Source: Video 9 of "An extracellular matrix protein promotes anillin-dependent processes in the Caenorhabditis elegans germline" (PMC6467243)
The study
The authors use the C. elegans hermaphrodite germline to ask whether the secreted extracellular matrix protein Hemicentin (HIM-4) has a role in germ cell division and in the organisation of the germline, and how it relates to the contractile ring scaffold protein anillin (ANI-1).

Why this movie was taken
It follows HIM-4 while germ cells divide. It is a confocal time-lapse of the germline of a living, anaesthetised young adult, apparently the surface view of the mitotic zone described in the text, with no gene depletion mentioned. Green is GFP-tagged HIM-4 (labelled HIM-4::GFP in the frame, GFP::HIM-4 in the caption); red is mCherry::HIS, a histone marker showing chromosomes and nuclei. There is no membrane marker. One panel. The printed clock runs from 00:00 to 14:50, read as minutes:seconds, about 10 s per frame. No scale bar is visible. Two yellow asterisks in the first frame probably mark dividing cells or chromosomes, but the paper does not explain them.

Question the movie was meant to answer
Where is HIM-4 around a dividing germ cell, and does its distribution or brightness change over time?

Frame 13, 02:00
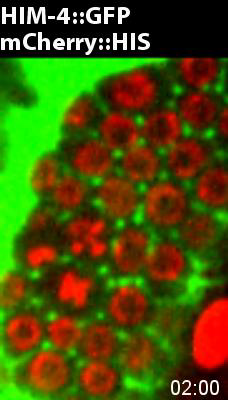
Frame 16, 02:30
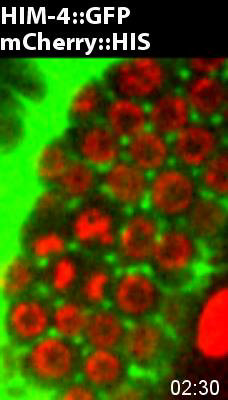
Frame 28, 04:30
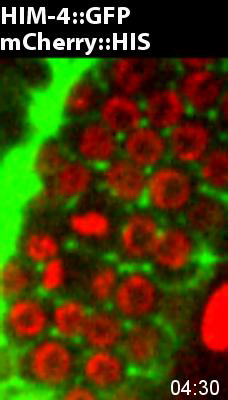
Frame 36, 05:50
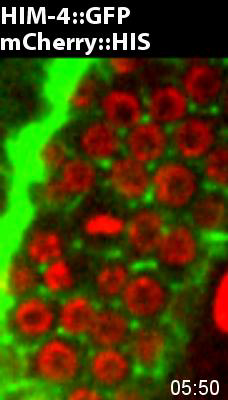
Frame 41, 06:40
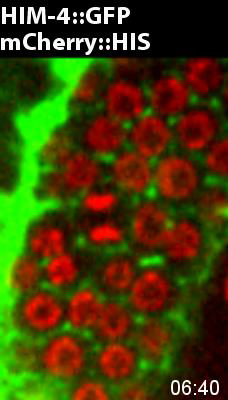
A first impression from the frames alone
The HIM-4 wedge and bar at the gonad edge may be the overlooked furrow of the third dividing cell, later handed to its neighbour's furrow. Frames show: the gonad-edge cell probably enters anaphase near 00:40, but its sister set goes out of focus and the notes never identify a furrow for it. From about 06:40–07:00 a small, dim, clumpy nucleus becomes visible next to an older interphase nucleus. The HIM-4 wedge, then row of foci, then short bar (06:20–07:40) lies roughly midway between this nucleus and the clumpy gonad-edge nucleus. That is about six to seven minutes after the edge cell's anaphase, close to the interval at which HIM-4 joins in the other two cells. The same deposit then shifts toward the upper-asterisk cell's midplane and moves inward with its furrow. Inference: one division's leftover HIM-4 could feed the next cell's furrow, which would explain why the bar first sat beside a chromatin set and why that furrow side is richer in HIM-4. The sister identity is not proven.

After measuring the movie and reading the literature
Two dividing germ cells share a matrix plug
In one pair of neighbouring worm germ cells, a plug of the matrix protein hemicentin forms between the two daughters of the first cell, moves to the border with the second cell, merges with a small spot already there, and ends up in the closing cleft of the second cell; whether the same protein passes from one cell's cleft to the other's is not proven.

What could not be shown comes first. Whether hemicentin from one cell's furrow is reused by its neighbour is not proven. The material was not marked, there is no membrane label, and the pattern was seen in 1 of 2 adjacent dividing pairs: in this movie, not in Video 10.

What is seen is clearer than the first reader could say. Besides the two starred cells, a third germ cell divides at the gonad edge. Its upper chromosome set goes dim but can be followed without a break from anaphase at frames 8-9 to the small clumpy nucleus; the older nucleus close by is a separate object. This fixes the cell's division plane. Hemicentin rises in that plane from frames 34-36, about 4.5-5 minutes after the cell's anaphase and before the upper-starred cell enters its own, and a thin line remains between the daughters afterwards. The wedge and bar are therefore most likely the edge cell's furrow deposit.

The bar then reaches the border with the upper-starred cell. Here a fresh measurement narrows the story. A stationary spot already sits at the border and brightens as the moving peak approaches; the two become one at frame 49. From then on a single deposit lies at the shared corner, and relative to the upper cell's nuclei it moves from -29 to -9 pixels while the other side closes from +32 to +5.

Three measurements go against a simple transfer. The core signal falls by more than half between frames 48 and 68 and then regrows; from frame 60 the trailing end of the bar keeps a constant distance from the edge cell's daughter; and the border spot gained signal before the merge. In Video 10 the edge cell's hemicentin again enters from the outer surface, but the inner cell builds its patch from border spots and its far side. There the two cells divided almost together, here five minutes apart; that this matters is speculation.

The favourable evidence is the continuous merged peak, the absence of a bar left behind, and the paper's bleaching result that hemicentin at the rachis barely exchanges.

The source paper already describes patches between cells moving into a furrow and merging, apparently from the lower-starred cell of this movie. What remains is that one contributing patch may be another cell's furrow deposit. No report of this was found, but two original hemicentin papers could not be opened. The one-sided enrichment is real in this cell, yet the richer side did not ingress further. Photoconverting the bar before frame 47, with a membrane marker, would decide.

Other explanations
(a) Relay: E's deposit stops at the corner and disperses or leaves focus, while U builds its own from the border spot and other patches. For: two separate peaks until frame 48, core signal fall and regrowth, Video 10's inner cell builds its own from border spots, 27 to 251 between frames 24 and 64, while the edge bar stays below them, and the paper's foci i/ii to iii. Against: one continuous peak from frame 49, no bar left in E. About 0.35.
(b) Bar was always U's. For: it becomes obvious around U's anaphase. Against: signal in E's plane rises before that, and a partition-like line stays. About 0.1.
(c) Infolding of bright coelomic HIM-4 at the edge unrelated to division. For: the wedge begins continuous with saturated edge green. Against: it lies between newly separated sisters and detaches inward. About 0.05-0.1; infolding through E's furrow is compatible with the main reading.
(d) Drift or focus. Drift is corrected against nuclei; a focus change could explain part of the signal fall, though not the merging. As sole cause under 0.05.
(e) Dim nucleus is an old interphase nucleus: rejected.

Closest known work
Nearest, opened: PMC6467243 (source). Same: patches already lying between cells are recruited to a dividing cell's plane, merge, and move in with the furrow. Differs: there the patches are resting ones; here one contributor is the deposit of another cell's own furrow. What is left as new is only that contributor, in one pair. Also opened: PMC3707829 (hemicentin review): surface hemicentin gathers at the furrow in mouse embryos and later returns to an even distribution; no neighbour sharing in the passages read. Not available: PMC3046554 and PMC3181513 (original hemicentin cytokinesis work, tried). Abstract only: PMC6562445 (neighbour cells crossing a furrow), PMC7349700 (furrows joining within one multinucleate cell).

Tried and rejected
Signal conservation as proof of transfer: withdrawn after the core measurement (37,400 to 15,900 to 54,600); the earlier roughly flat values came from a looser window. A two-speed hand-over: weakened, because after frame 60 the bar's trailing end is fixed relative to E's lower nucleus. Idea that U's HIM-4-rich side moves further: not so relative to its own nuclei. Automatic backward tracking of the sister: captured by an older nucleus, replaced by profile peaks. Repeat of the hand-over in Video 10: not seen. Core values at frames 43-46 include the gonad-edge glow and are not used.

